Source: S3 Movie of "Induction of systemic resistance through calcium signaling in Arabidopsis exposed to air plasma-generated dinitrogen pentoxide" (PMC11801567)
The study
The authors use an air plasma device to make three gases (N2O5, NOx or O3), blow them onto Arabidopsis thaliana plants, and examine calcium, plant damage and defence-related genes.

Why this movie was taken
It is the NOx case in a set of whole-body exposures that also includes dry air, N2O5 and O3. The NOx gas is a mixture of NO (about 350 ppm) and NO2 (about 99 ppm), delivered through a tube ending 10 mm from the plant. The plant is a three-week-old Col-0 Arabidopsis expressing the calcium sensor GCaMP3 from the 35S promoter (green, brighter when cytosolic calcium rises). One panel shows the whole plant under a fluorescence stereo microscope, acquired every 0.52 s. The printed clock, read as min:s, runs from -00:15 to 05:00; zero is probably the start of exposure. The length of gas exposure in this movie is not stated (15 s for NOx in the damage tests). No scale bar is visible in the frames seen.

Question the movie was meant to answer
Does cytosolic calcium change in a plant exposed to NOx gas, and if so when, where and for how long?

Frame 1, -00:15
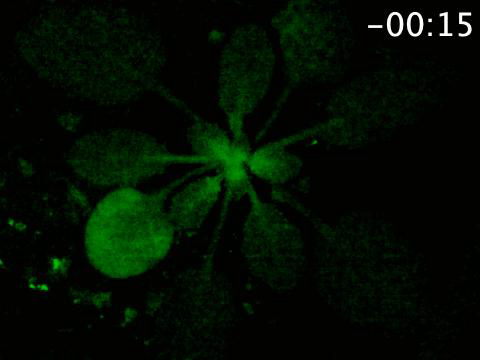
The plant is an Arabidopsis rosette before NOx exposure, its leaves radiating on petioles from a shoot apex that carries the youngest leaves. In plant cells, pumps and exchangers normally hold cytosolic calcium near 100 nM, while the vacuole, ER and cell wall store far more; opening channels lets calcium rush in within seconds. GCaMP3 reports that rise by brightening when calcium binds its calmodulin domain. The gas should enter mainly through stomata and dissolve in the wet cell walls, where NO can act as a signal and NO2 can form nitrous and nitric acids and oxidise membranes. The experiment asks whether this opens calcium channels, and whether any signal stays in exposed leaves or travels through the veins, as wound signals do in other studies.

For now the rosette appears to be at rest: most expanded blades are dim, with no bright front. One round leaf already shows a faint mesh along its veins, so some vein contrast belongs to the resting plant. The apex and young leaf bases are brighter, probably because small, cytoplasm-rich cells pack more sensor into each area. One rounded leaf, perhaps a cotyledon or early leaf, glows evenly; higher sensor level, autofluorescence or raised calcium could each explain that, and one frame cannot separate them. Later changes must therefore be judged against each leaf's own baseline.

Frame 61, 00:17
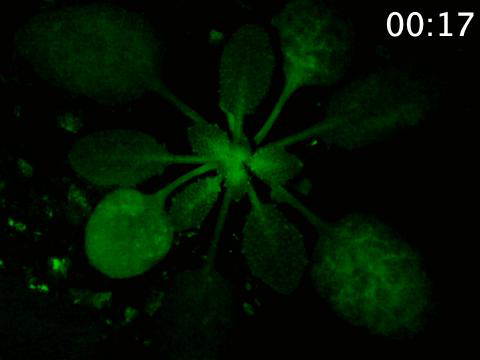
Cytosolic calcium is now rising in several older leaves, after a lag of roughly 11-14 s if zero marks gas onset. In the first seconds after zero the rounded leaf dims briefly, but soil particles beside it dim with it, so this is a change in light, probably as gas delivery started, and not a fall in calcium. At 00:11 the middle of one expanded leaf begins to brighten, and by 00:17 most of that blade is bright in a reticulate, patchy pattern. At almost the same moment two other older leaves respond from their stalks: a round leaf brightens in its petiole and blade base together, and the petiole of the rounded leaf rises before its blade does. The opposite large leaf is just starting, and the apex and youngest leaves show no increase.

The lag probably covers gas delivery, entry through stomata and dissolving in wet cell walls, before acid, oxidant or NO chemistry opens calcium channels. In the first leaf, cells along veins and cells between them gain a similar share of their eventual rise, so the mesh need not mean that veins lead. Three leaves starting together in different parts fits gas reaching several places directly, but the petiole-first start also leaves room for signalling through the stalk.

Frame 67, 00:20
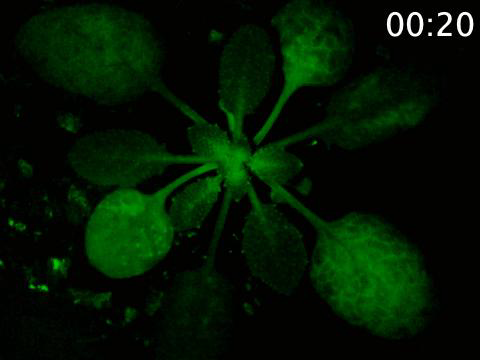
The calcium rise is spreading through blade tissue and recruiting more older leaves. In the first strongly responding leaf, GCaMP3 fills the gaps in the network within about 3 s, so most of the blade is now bright. Its petiole brightens clearly only toward 00:20, after the blade. The large leaf on the opposite side of the rosette rises diffusely, first in mid-blade, and another expanded leaf brightens in a band along one side of its outer blade while its petiole barely changes. The apex and younger leaves remain near baseline.

Two leaves run the other way. The round leaf is brightest in its petiole and blade base, with the outer blade still patchy, and the rounded leaf's petiole has made about half its rise while its blade is only beginning to respond. The plant therefore has no single direction of spread: some leaves start in the lamina and some at the stalk. Gas touching different parts at slightly different moments explains both, with calcium then relayed onward from cell to cell; a signal arriving through the petiole could explain only the second group. Young leaves may receive less gas or be less sensitive.

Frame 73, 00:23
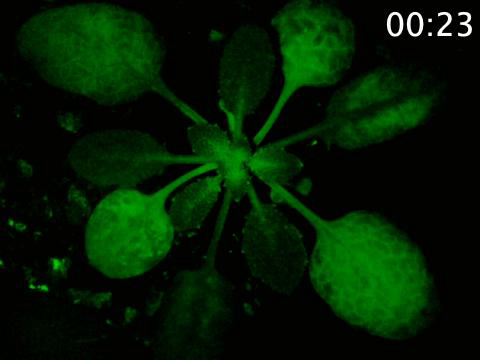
The calcium response is strengthening within older blades and recruiting another of them, while the apex and younger leaves still hold near their baselines. In the strongest leaf, GCaMP3 brightens until most of the earlier network merges into a nearly continuous signal, and its petiole keeps rising behind the blade. The opposite large leaf also climbs diffusely, and an older leaf that was dim at 00:20 now starts to brighten in its blade.

The banded leaf now responds on both sides of a dark midrib, which supports calcium entry starting in the lamina, where stomata and air spaces give gas access, rather than along the main vein. Dark islands inside a bright mesh persist in two rounder leaves, so minor veins or uneven gas uptake could still shape the pattern. One of these is the leaf that glowed before exposure; its new mottling suggests a modest response on top of that baseline. Staggered starts probably reflect local gas dose, leaf age or both.

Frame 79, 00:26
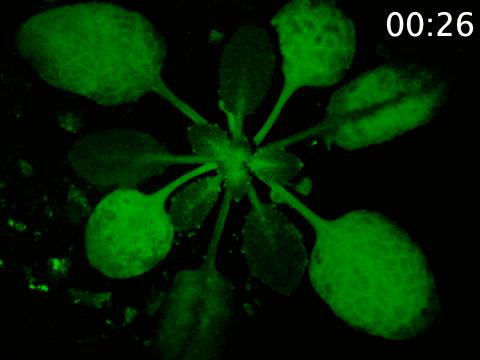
Calcium entry is still outpacing removal in the older leaves, and the response is extending through the lamina of those that started late. In the banded leaf, GCaMP3 rises on both sides of the midrib and spreads toward the blade base and margins over about 3 s, yet the midrib stays dark and the petiole barely changes. The leaf recruited at 00:23 now shows a similar two-sided pattern, more weakly, but its petiole is rising in step with the blade. Gas-triggered entry in the blade suits the banded leaf best, although a thicker midrib with less sensor signal could also look dark.

The large, diffusely responding leaf brightens further, with fine lines standing out like minor veins, so cells around small veins may respond strongly even where the midrib does not. The rounded leaf also climbs clearly above its earlier level, confirming a response on top of its glow; its signal has moved from the petiole through most of the blade, with the outer end lagging. Dark islands persist in the other round leaf, probably poorly exposed or less responsive patches. The apex has just begun to edge up, by less than a tenth, while young blades remain near baseline.

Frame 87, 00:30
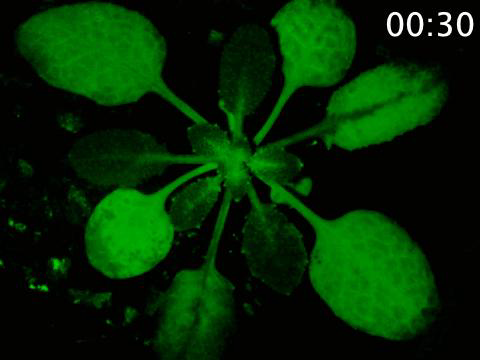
Calcium entry is still outpacing removal, and late-responding tissue is catching up with the rest of each older blade. In the banded leaf, GCaMP3 evens out on both sides over about 4 s, reaches farther toward the tip and narrows the dark strip along the midrib from its flanks. Cells beside the midrib therefore respond after the flanking lamina, which fits cell-to-cell relay inward or simply slower gas access there; the remaining dark core could still be thick, sensor-poor tissue. Its petiole rises only slightly, well after the blade.

The leaf recruited at 00:23 now climbs clearly through its blade and base. Its petiole keeps pace with the blade, both near half of their eventual rise, while its margins lag. In the round leaf, many dark islands fill in, so these were mostly delayed patches rather than unresponsive ones. The earliest large leaves gain less, perhaps because calcium or the sensor is nearing its ceiling.

The rosette centre is now joining: the apex and the bases and midribs of several young leaves have begun to brighten, though their blades barely change.

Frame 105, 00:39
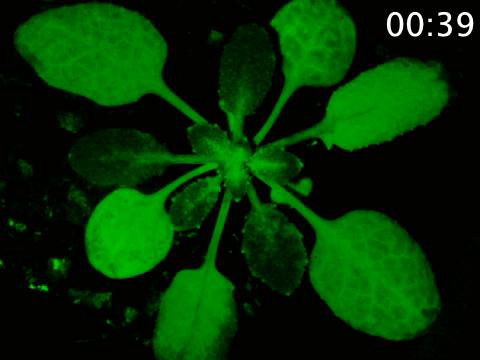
The older blades have reached a plateau while the rosette centre is rising, so the response is widening from old tissue to young. In the banded leaf and the leaf recruited at 00:23, GCaMP3 becomes almost uniform, and the dark midrib strips close to thin lines. The dark core was therefore mostly tissue that responded late and not tissue poor in sensor. The banded leaf's petiole still trails its blade, while the other late leaf's petiole has climbed with its blade.

The earliest blades are no longer climbing, but they have hardly begun to clear calcium: tissue between their veins stays within a few percent of its peak. A fine mesh stands out again because the veins are a little brighter than the tissue between them, as they were at rest. Entry and removal seem to be roughly balanced at a high level, or the sensor is near its ceiling. The rounded leaf has also reached its plateau.

The apex has completed about half of its rise, and the bases and midribs of young leaves about a quarter to a third, with patches appearing in their blades. Old tissue leads and young tissue follows by about 20-30 s.

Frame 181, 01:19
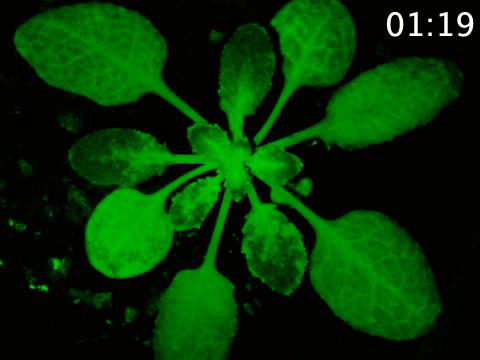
The calcium response has shifted inward: the older blades have begun to clear calcium while the apex and young leaves, already rising at 00:39, stand near their highest level. GCaMP3 at the apex largely levels off by about 01:00. Young leaves brighten more gradually, first at their bases and midribs, and some also develop bright mid-blade patches. In one elongated young leaf the bright zone advances from base toward tip, reaching half its height near the base at about 00:46, in mid-blade at about 01:00 and near three quarters of its length at about 01:11, while its tip makes only a small separate rise.

This base-to-tip advance fits a signal entering through the petiole or relayed from cell to cell along the blade. The scattered patches suit local gas entry too, so the route remains open.

All the large older leaves hold their plateau until roughly 01:00-01:10 and then decline together, interveinal tissue faster than fine veins and petioles. The late leaves did not wait longer for recovery, so their plateaus were shorter. A shared end suggests that the stimulus was fading everywhere at once, with pumps then gaining on entry. The fall takes tens of seconds, far slower than the rise. The rounded leaf barely falls.

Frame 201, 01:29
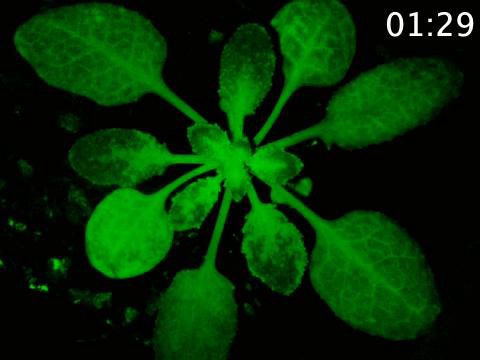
The older blades keep clearing calcium while the rosette centre holds its elevated level, so the response is now concentrated in the apex, young leaf bases and petioles. GCaMP3 falls steadily over these 10 s in most of the large leaves. Bleaching or a lamp change should also have dimmed the apex and rounded leaf, but they barely change, so the fall probably reflects calcium pumps and exchangers refilling the vacuole, ER and cell wall.

Recovery is uneven within blades. One elongated late leaf dims most toward its tip and outer lamina, and a fine mesh emerges as the tissue between the small veins darkens, while its base and petiole stay brighter. Distal cells may have taken up less calcium or had longer to clear it; entry may also persist near the base. The large early leaves show the same vein-over-lamina contrast more sharply.

Most young leaf bases are at their peak, but the signal is still travelling in at least one of them: in the elongated young leaf, mid-blade tissue gains about a tenth while the base stays level, so the bright zone moves outward toward the tip.

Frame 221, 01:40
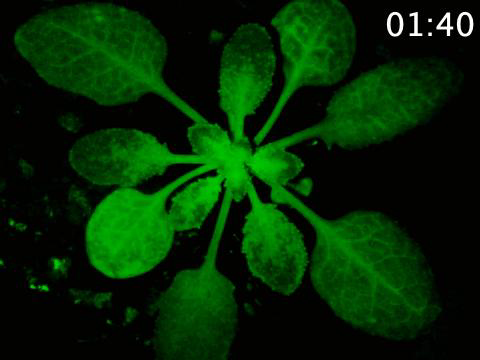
The older blades keep clearing calcium at a slow, steady pace, and the rounded leaf now appears to join them. GCaMP3 fades gradually over these 11 s across the large early leaves and both late leaves. In the rounded leaf it dips slightly between the small veins, so a faint mesh appears in a blade that had been almost uniform. This is the vein-over-lamina pattern of the other older leaves, reached here about 15-20 s after they began to decline, perhaps because calcium entry lasted longer.

In the first strongly responding leaf, vein-associated cells keep about two thirds of their rise while the lamina keeps about half. A faint mesh was already present before exposure, so only this extra contrast reports calcium; slower recovery and prolonged entry around veins cannot be separated. The late leaf with the dim tip continues to fade there most, keeping its base-to-tip gradient.

The apex holds its level. In the elongated young leaf the base has started to fall while mid-blade tissue still gains more than a tenth, so a broad calcium wave is travelling outward through it.

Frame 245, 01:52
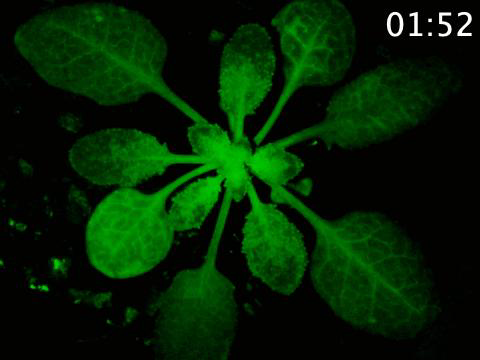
The older blades are still clearing calcium, and the rounded leaf is now plainly doing so too. GCaMP3 dims further between its small veins over these 12 s, turning the faint mesh of 01:40 into a distinct vein network. That supports a response on top of its initial glow: sensor level or autofluorescence alone should not produce a network that sharpens with time.

In the large early leaves and the late leaf with the dim tip, the lamina fades gradually while veins and petioles lose less, with no sudden drop or second rise. This smooth decline probably reflects pumps and exchangers gaining on a dwindling calcium leak. The late leaf's outermost tip is nearly dark, so its distal tissue is furthest along in recovery, though it also started dim.

The apex holds its level, but young leaf bases have begun to clear, losing about a tenth in two of them. In the elongated young leaf tissue beyond mid-blade still brightens, so recovery follows the wave outward from the base: each region rises, peaks and then falls. The dim tip ahead of it has not joined.

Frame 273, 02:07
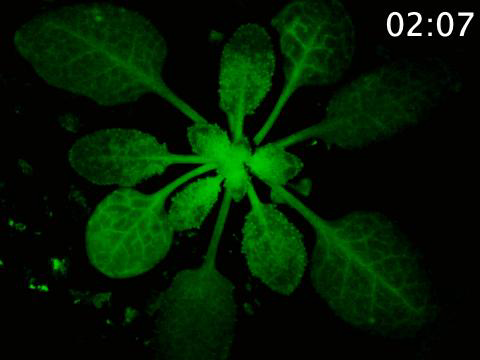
The rounded leaf is now in its main clearing phase, with interveinal cells lowering calcium faster than the cells along its veins. Over these 15 s, GCaMP3 drops steadily in the islands between the veins, most clearly in the half toward the rosette and near the petiole, while the midrib and branches stand out and the outer margin stays brighter. Soil particles on that side also dim by about a tenth, so part of the overall drop is a change in light, but not the growing contrast between vein and lamina. Earlier-responding leaves showed the same order, so slower recovery or longer entry around veins looks like a general property of this response.

The large older leaves keep fading, and their petioles continue to decline behind the blades.

Young tissue is clearing from the base outward. Two young leaves away from the strongest light change lose a fifth of their basal signal, and a third falls too. In the elongated young leaf the brightest band has moved to the outer half of the blade and now meets the dim tip at a sharp edge, where it stops. The apex holds its level.

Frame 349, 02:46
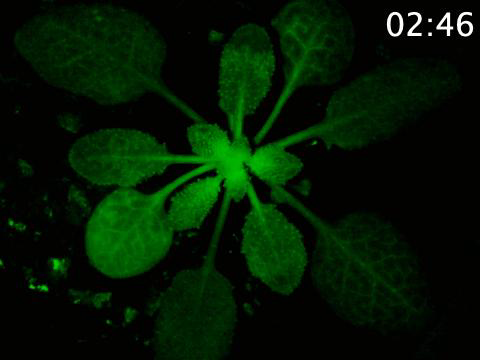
Calcium clearance now extends into the vein-associated cells, petioles and rosette centre. In the large early leaves, GCaMP3 fades along midribs and petioles, leaving only a faint mesh in the blades. The rounded leaf's vein network loses contrast and its blade becomes more even, while its lamina no longer falls, so the cells along its veins are catching up with a lamina that has finished. This strengthens the case that the extra vein contrast came from lingering calcium; fixed differences in sensor level should have persisted.

Young tissue is recovering too. The bright area around the apex and young leaf bases shrinks gradually, and mid-blade patches even out in two elongated young leaves. The young-tissue response was delayed and slow, starting and ending after that in the older blades. In one of these leaves the outward wave fades just short of the tip, leaving a sharply bounded dim tip that never took part in it.

The dim tip of one late leaf and the margins of another are slightly more visible relative to their blades. They remain above their levels before exposure, so they show no undershoot; returning light, a small late rise or slower clearing could explain it.

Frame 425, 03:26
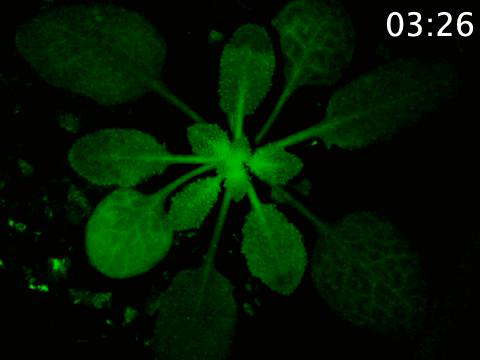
The plant is in the slow tail of recovery, with pumps and exchangers still lowering calcium in the tissues that held it longest: veins, petioles and the rosette centre. In the large early leaves, GCaMP3 along midribs and branches fades over these 40 s while the lamina changes little. One of these blades loses most of its vein pattern, and its opposite retains only a faint mesh, whose contrast is now about what it was before exposure. The remaining mesh is therefore probably fixed structure or sensor level, and the contrast that has gone was lingering calcium. The rounded leaf's veins also keep merging into its lamina.

The apex falls by about 5% and the small central leaves by up to about a tenth. They remain well above their own starting levels, so young tissue is not back at rest: the apex is still over a third brighter, and several young blades are at more than twice their starting signal. The bases of three larger young leaves have stopped falling. The elongated leaf keeps its sharply bounded dim tip, which the outward wave did not enter; low sensitivity, acid quenching or local damage there could each explain that. No travelling wave crosses the rosette now.

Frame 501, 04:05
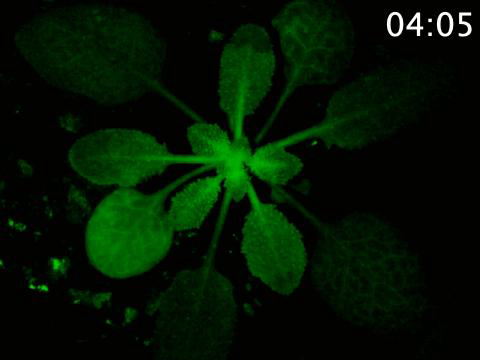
The plant is still in the slow tail of recovery, with pumps and exchangers removing the last excess calcium from the older leaves and no travelling wave. Over these 39 s GCaMP3 fades gradually in the large older blades and their petioles, and the vein mesh of the early leaves becomes fainter. The rounded leaf's vein network is now nearly lost in an even blade that stays bright, only about a tenth above its level before exposure. Its lasting glow is therefore mostly baseline, from more sensor or autofluorescence, with the calcium response superimposed on it.

The small dim patch near the tip of one young leaf has nearly evened out, which favours a temporary cause there. The elongated leaf's dim tip does not follow: its edge stays as sharp as at 03:26 and its signal remains about half that of the tissue behind it.

The apex and small central leaves decline by only a few percent, and the bases of the larger young leaves are steady at about twice their starting signal. Their clearance has stalled above rest, as continued entry, slow removal or a change in the sensor could explain.

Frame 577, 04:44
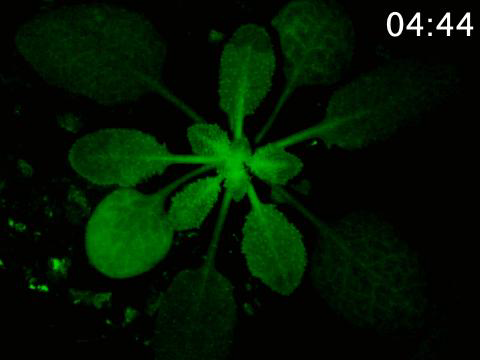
The large older leaves have reached a steady state, with little further calcium being removed and no new entry visible in them. Over these 39 s GCaMP3 in their blades, veins and petioles stays level, and so does the midrib of the large leaf with the long bright petiole. The rounded leaf is also unchanged, at roughly a tenth above its level before exposure.

Young tissue is not declining. The bases of the larger young leaves gain about 5% and the small central leaves a few percent, while the apex is flat. Small local changes in light could account for some of this, but particles near these leaves are steady, so a slow renewed calcium rise is possible; it is far weaker than the first response and has no moving front.

A faint mesh persists in two round early leaves and hardly changes, as expected of fixed structure or sensor level. The elongated leaf's dim tip also barely changes, although its edge is slightly gentler; lasting quenching, low sensitivity or local damage remain possible.

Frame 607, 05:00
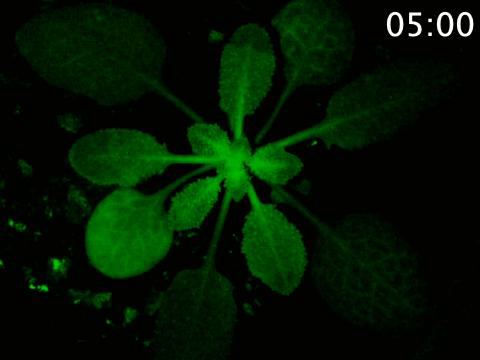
Cytosolic calcium is now essentially steady in the older leaves, with entry and removal close to balance. Over these 16 s GCaMP3 changes no more than it flickers from frame to frame, and young leaf bases creep up by no more than a percent or two. The faint mesh in the two round early leaves and the elongated leaf's dim tip persist; the mesh resembles the one before exposure, while the tip's cause remains open.

Within this recording, the older blades made one prolonged transient: half of the rise was reached by about 18-31 s, a plateau lasted until about 01:00-01:10, half was lost by about 01:36-01:53, and they end within about 5-20% of the rise above their start. The centre and young leaves followed by about 20-40 s and end with about half or more of their rise remaining, after a slight late increase in some bases.

The first large blades responded in the lamina before the petiole, but two other older leaves started at the petiole or blade base. Direct gas entry at several sites explains both orders; whether a signal through petioles also fed the young leaves, where the rise advanced from base to tip, remains unresolved.

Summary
Plant cells hold cytosolic calcium low, so channel opening gives a fast rise that pumps and exchangers must reverse. A brief dimming of the rounded leaf just after zero is shared by soil particles, so it is light, not calcium. GCaMP3 begins to rise at about 00:11-00:14 in three older leaves at once: in mid-lamina of one, at the petiole and blade base of another, and in the petiole of the rounded leaf. Older blades reach half of their rise between about 00:18 and 00:31. Two large leaves and the banded leaf light their lamina before the petiole; the rounded leaf runs from petiole to tip, and one late leaf rises in both together.

The blades hold a plateau until about 01:00-01:10 and then clear, lamina faster than veins, with petioles behind. Meanwhile the apex begins to rise before 00:30 and levels off around 01:00, and young leaves rise from base outward; in one, a wave travels toward the tip until about 02:25. A faint vein mesh exists before exposure and much of the final mesh matches it. By 05:00 the older leaves are steady near baseline, while young tissue remains clearly brighter than at the start.

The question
Yes: cytosolic calcium very probably rises after NOx exposure. The older blades brighten roughly six- to fourteen-fold (the rounded leaf, already bright, only about two-fold), and lose half of the rise by about 01:36-01:53. The centre and young leaves rise 20-40 s later and less in proportion. In the companion dry-air movie no such fast rise occurs: blades drift down by roughly a tenth in the first minute, then brighten slowly over several minutes. Airflow alone is therefore an unlikely cause, with the limit of one plant each.

The movie answers when and where clearly for this plant, but duration only partly, because young tissue is still elevated at the end and slow brightening also occurs in dry air. It cannot separate NO from NO2, and exposure length is unstated. Single-wavelength GCaMP3 gives relative calcium, and pH could alter it.

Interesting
1. Large leaves start at different times, with half-rise times up to about 12 s apart, yet begin to fall within about 20 s of each other, near 01:00-01:20, so late leaves have shorter responses. A shared end could mean that the gas faded everywhere together, or that entry shuts off by a common clock. Vary the exposure length and see whether the end moves.

2. In one elongated young leaf the signal moves from base to tip, with half-rise at about 00:46, 01:00 and 01:11 and the peak later still outward. It stops at a sharp line, leaving a dim tip that made only a small early rise. The wave and its stop are clear; a signal through the petiole, cell-to-cell relay, and local damage or acid quenching at the tip are guesses. In the companion local N2O5 movie young tissue brightens after the exposed leaf, so travel between leaves is plausible, though stray gas is possible. In wounded Arabidopsis, GLR3.3 and GLR3.6 carry such signals through veins (PMC12411437), whereas one leaf volatile raised calcium only locally, after reaching guard cells and then mesophyll (PMC10582025). Expose one enclosed older leaf, then repeat with its petiole cut or in *glr3.3 glr3.6* mutants.

3. Young leaves keep about half or more of their rise at 05:00, and some bases climb again by roughly a tenth after 03:26. Continuing entry, slow removal, changed sensor brightness or the slow drift seen in dry air could each contribute. Confidence in the residue is high, in its cause low; use longer recordings with a ratiometric calcium sensor and a pH sensor.

